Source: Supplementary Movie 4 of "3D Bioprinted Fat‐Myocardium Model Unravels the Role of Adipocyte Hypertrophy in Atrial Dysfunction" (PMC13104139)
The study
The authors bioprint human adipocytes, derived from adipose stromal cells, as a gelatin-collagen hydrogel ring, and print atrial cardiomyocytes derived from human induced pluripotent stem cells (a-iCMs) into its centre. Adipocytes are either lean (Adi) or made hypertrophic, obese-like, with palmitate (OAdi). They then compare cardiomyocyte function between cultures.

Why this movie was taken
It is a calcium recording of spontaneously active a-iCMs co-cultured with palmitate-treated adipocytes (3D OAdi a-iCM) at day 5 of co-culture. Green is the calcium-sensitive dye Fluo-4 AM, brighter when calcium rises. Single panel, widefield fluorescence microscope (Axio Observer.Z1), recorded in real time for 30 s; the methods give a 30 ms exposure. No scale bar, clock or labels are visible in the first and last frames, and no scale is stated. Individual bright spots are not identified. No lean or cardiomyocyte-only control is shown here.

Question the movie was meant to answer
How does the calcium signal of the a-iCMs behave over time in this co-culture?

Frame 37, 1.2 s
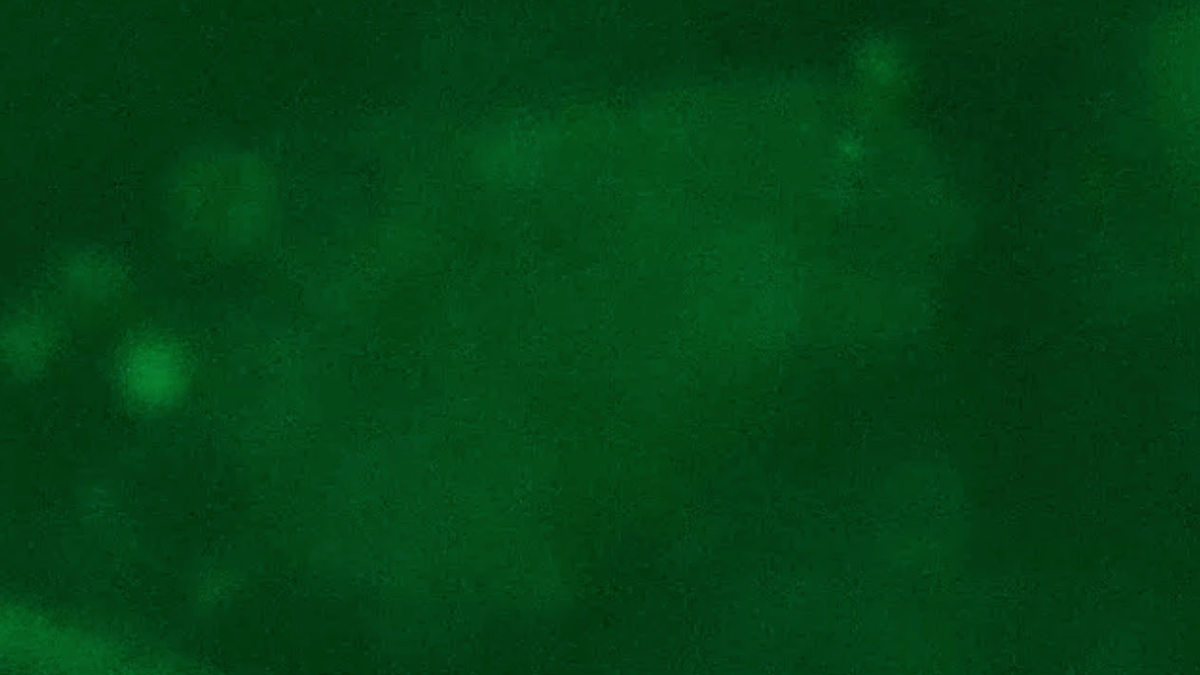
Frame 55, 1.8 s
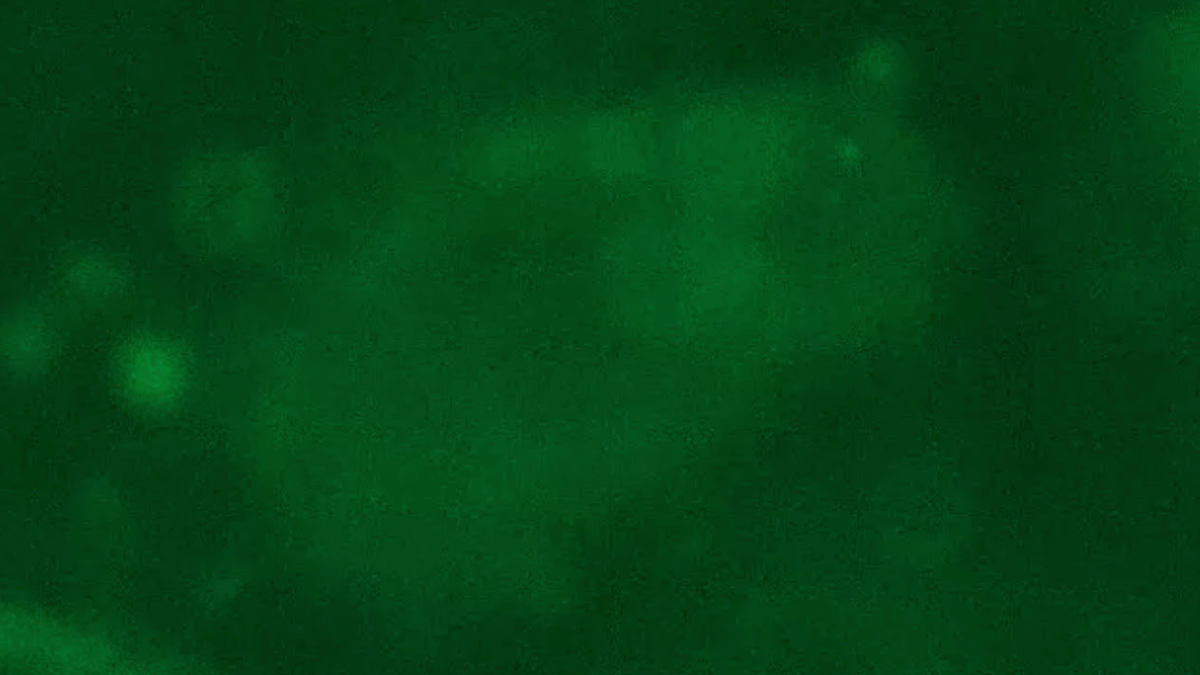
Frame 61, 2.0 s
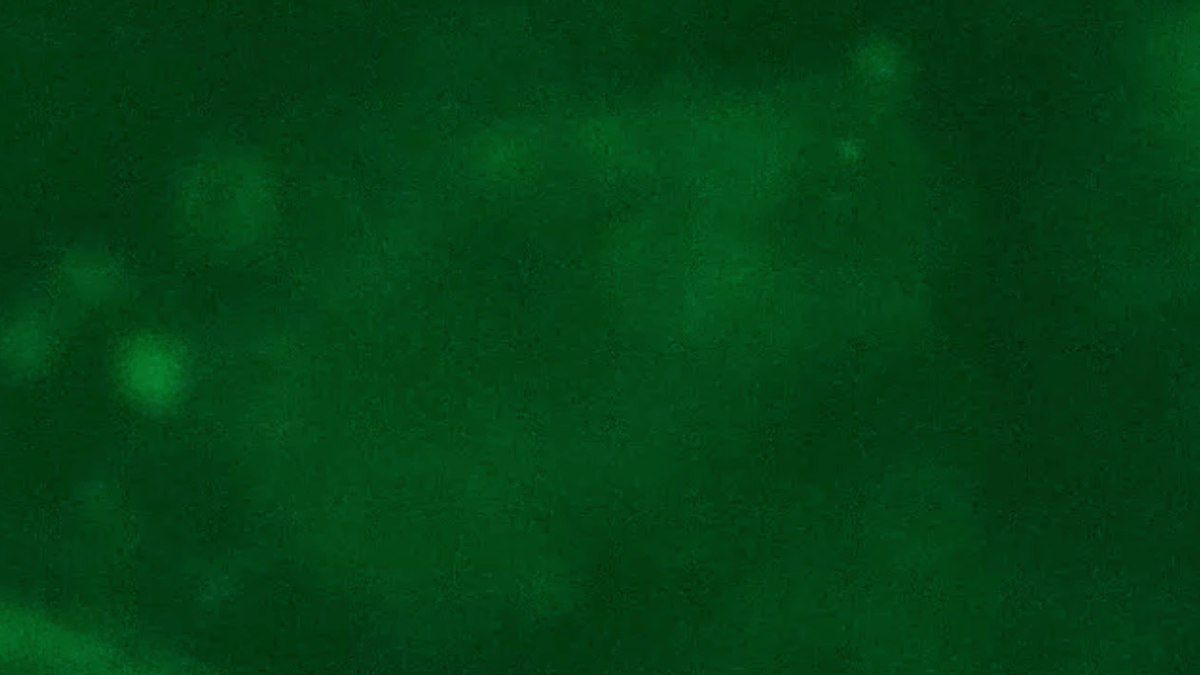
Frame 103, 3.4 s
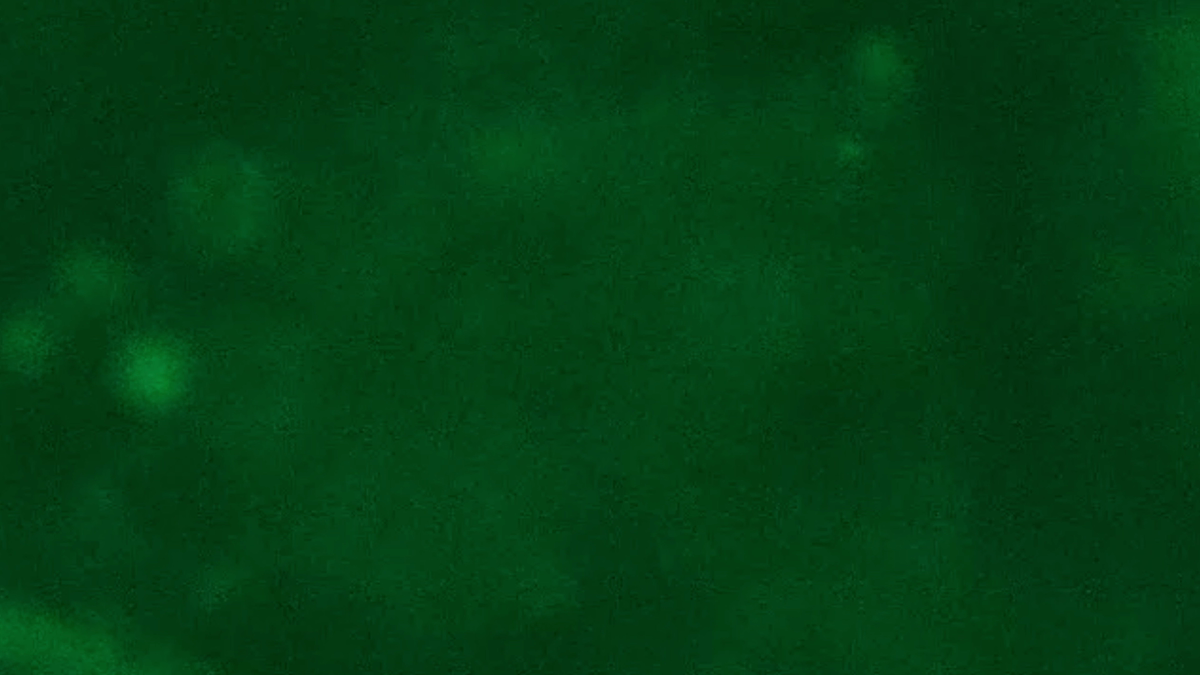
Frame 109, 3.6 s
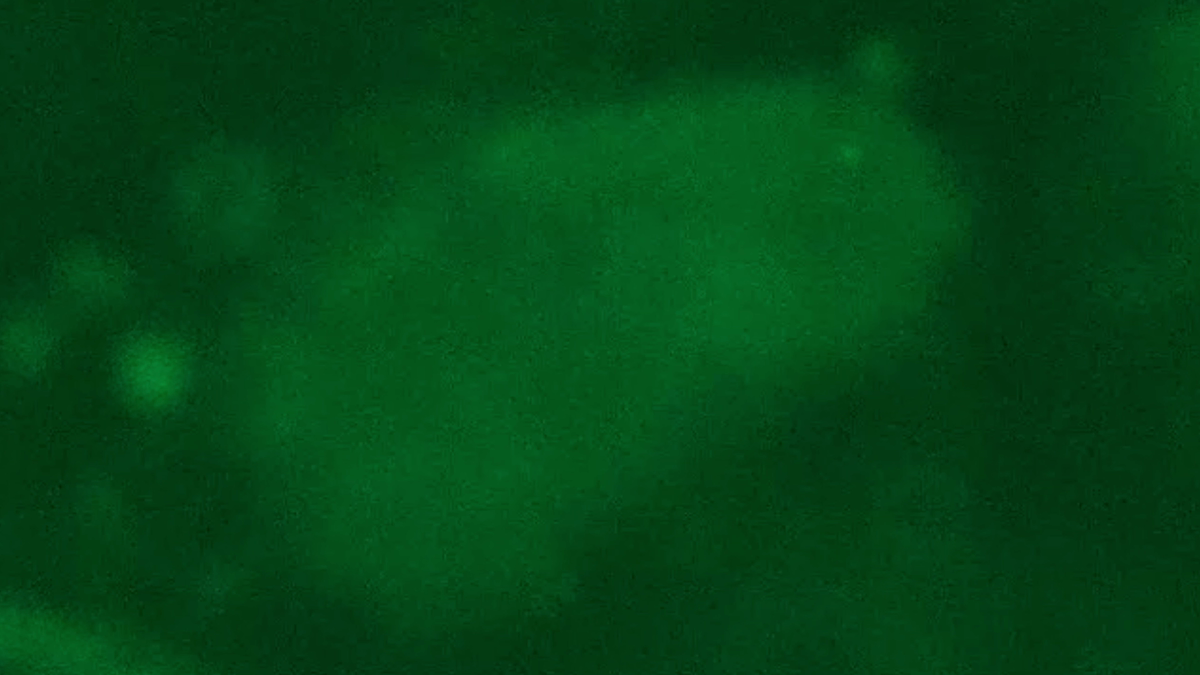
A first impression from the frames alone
Beat intervals cluster near 2, 3 and 4 times a hidden period of about 1.2 s, with one half-period shift, as if a faster pacemaker were firing behind intermittent exit block. Seen in frames: upstrokes at about 1.2, 3.6, 8.5, 11.6, 15.2, 18.9, 23.8, 27.4 and 30.0 s give intervals of about 2.4, 4.9, 3.0, 3.7, 3.7, 4.9, 3.7 and 2.6 s. My notes rejected beat skipping because 3.0 and 3.7 s are not multiples of 2.4 s, but that tested only the shortest visible interval as the base. If the base is about 1.22 s, then 2.4, 3.7 and 4.9 s are 2, 3 and 4 cycles and 2.6 s is close to 2; only 3.0 s (about 2.5 cycles) fails. Beats 1 to 3 share one phase, and beats 4 to 9 share another, shifted by about half a cycle, with the last beat drifting by about 0.1 s. A period near 0.61 s would remove the shift, but the sampling tests it less well. Established knowledge: exit block from a pacemaker site gives pauses that are multiples of the pacemaker cycle, and a reset or a change of leading site shifts the phase once. Inference: the irregularity may be mostly failed delivery from a fairly regular source rather than a noisy pacemaker. The companion palmitate culture that contracts about every 1.2 s makes this base plausible, but that match may be chance. The fit is post hoc, on eight intervals with 0.2 s steps.

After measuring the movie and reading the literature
No hidden fast pacemaker shown behind irregular beats
In one 30-second recording, a clump of human atrial heart cells cultured with obese-like fat cells beats nine times at irregular gaps; the gaps loosely resemble multiples of 1.2 seconds, but finer timing leaves this borderline and no locked discharge was seen at the seven later predicted silent ticks that could be checked.

The tests that would settle this cannot be run here: there is no voltage signal, no raw fast recording and no second calcium recording of the co-culture. What follows concerns one aggregate and nine beats.

All nine upstrokes are real calcium rises, about 26% over a baseline with 0.5% noise, and the gaps are irregular, 2.3 to 5.0 s. The first reader proposed that they are 2, 3 and 4 ticks of a hidden 1.2 s pacemaker whose impulses often fail to leave. Six of eight gaps do lie near multiples; two do not.

Images change only every 0.2 s, and 1.2 s is six such steps. Placing the upstrokes between images with the shared transient shape, random gaps fit as well 22-29% of the time, or 4-7% when one misfit is forgiven; on grid times the latter was 0.2-0.7%. Fixing 1.216 s gives p of 0.009-0.03, in the finding's favour, but that number came from these same gaps. The evidence is borderline and was found after the fact.

Exit block predicts a source that fires in the pauses. Six of 13 listed ticks sit on the decaying beat and cannot be judged; at the seven later ones the aggregate is at most 3% of a beat above baseline. Local activity is not locked to the ticks: p = 0.17 in the most active blocks, where injected events of 4% of a beat stood out, and p = 0.26 at the spot that rises early in five of nine beats. Two of eight spot events do fall on ticks, though a non-beating control spot crosses threshold at one of those times. Power at 1.22 s was marginally raised, and higher at 1.5 s. A source outside the field or focus remains possible.

The weak pause fluctuations are stronger than in equal outside areas, but a patch that does not consistently lead is as active as the early spot. Failed initiation is therefore an inference, not a result.

None of the three other movies shows a hidden 1.2 s base. The palmitate co-culture contracting every 1.23 s is regular, and the one marked skip in another is about twice a visible 1.97 s rhythm.

The paper already plots what is probably this recording, arrows both long pauses as skipped beats and reports raised interval variation. Interval multiples as a sign of exit block are known in dogs. What stands is irregular beating, already reported; the hidden pacemaker is not supported.

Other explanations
1) Regular 1.2 s source, exit block and one phase reset (the finding): about 7%. For: 6 of 8 intervals near multiples; stable 1.23 s best period; p = 0.04-0.07 with one interval excused; hot-block power at 1.22 s marginally above its pointwise limit (0.332 against 0.322). Against: p = 0.22-0.29 with none excused; no locked discharge; three aggregates or panels with pauses or OAdi exposure show no such base. Untested: source out of field or focus, or too weak to see.
2) Skipped beats on a drifting slower rhythm (authors' wording): about 20%. For: 1 pause in S3 is about twice its 1.97 s interval; 2 of 8 intervals here, 4.97 s, are about twice 2.3-2.7 s. Against: the three 3.6-3.7 s intervals and 3.02 s fit only if the rhythm drifts.
3) Shift of leading site: about 8%. For: early-rise maps differ between beats. Against: whether an early rise is caught depends on sampling phase.
4) The 0.2 s grid makes the fit look sharper: shown for the excused-interval fit (p 0.002-0.007 becomes 0.04-0.07), but it does not create the irregularity. 
The remaining 10% is undecided.

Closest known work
Nearest, opened by passages: PMC11099791. Dogs with sinus node dysfunction have beat intervals near multiples of the shortest interval (660, 1336, 2633 ms), read as sinoatrial exit block with a computer model. Same logic; different in that the base interval is itself seen there and recordings last 24 h. What would be new is only its presence in an hiPSC fat-heart model, and that is not established here.
PMC13104139 (opened; source): skipped beats and interval variation already plotted.
PMC6981137 (opened by passages): optical mapping of human sinoatrial node reports exit block directly, the kind of evidence missing here.
PMC4337365 (opened by passages): review linking pacemaker-cell faults, reduced Cx43 and exit block to pauses.
PMC9541716 (opened, one passage): murine cultures with irregular intervals and long pauses.
PMC9583221 (opened by passages): hiPSC pacemaker-atrial tissue, proposed for studying exit block.
PMC6773847 (opened; only reference-list passages returned): hiPSC beat-rate variability.
Search listing only: PMC3695077 and PMC5612473 (local calcium releases in sinoatrial cells), PMC11592320 (adipocyte medium on hiPSC-cardiomyocytes).

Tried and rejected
Duplicated images and bleaching: each image lasts 6 file frames; the bleaching slope does not make beats. Shorter base 0.5-0.9 s: best sub-sample period 0.718 s, p = 0.14-0.15; 0.61 s is best only on grid times. Small-block search for pause events: maximum z 4.2 inside, 4.6 outside, so nothing; larger blocks showed coherent low-level fluctuation. Rhythm in hot blocks: best period about 1.5 s, above the shuffle limit (0.56 against 0.47), with 1.22 s marginal (0.332 against 0.322); the shuffle destroys autocorrelation and pauses last 1.4-2.6 s, so slow drift is a sufficient account, but this is not proved. A hump 2.0-2.6 s after beats is partly recovery from the post-beat dip. The match between pause activity and early-rise map is weak (rank correlation 0.32; 0.21 after controlling for amplitude, brightness and gradient). My earlier statement that the mean stays within 1% at all predicted ticks was too wide: it holds for the seven later ticks in a check, not those on the decay tail.

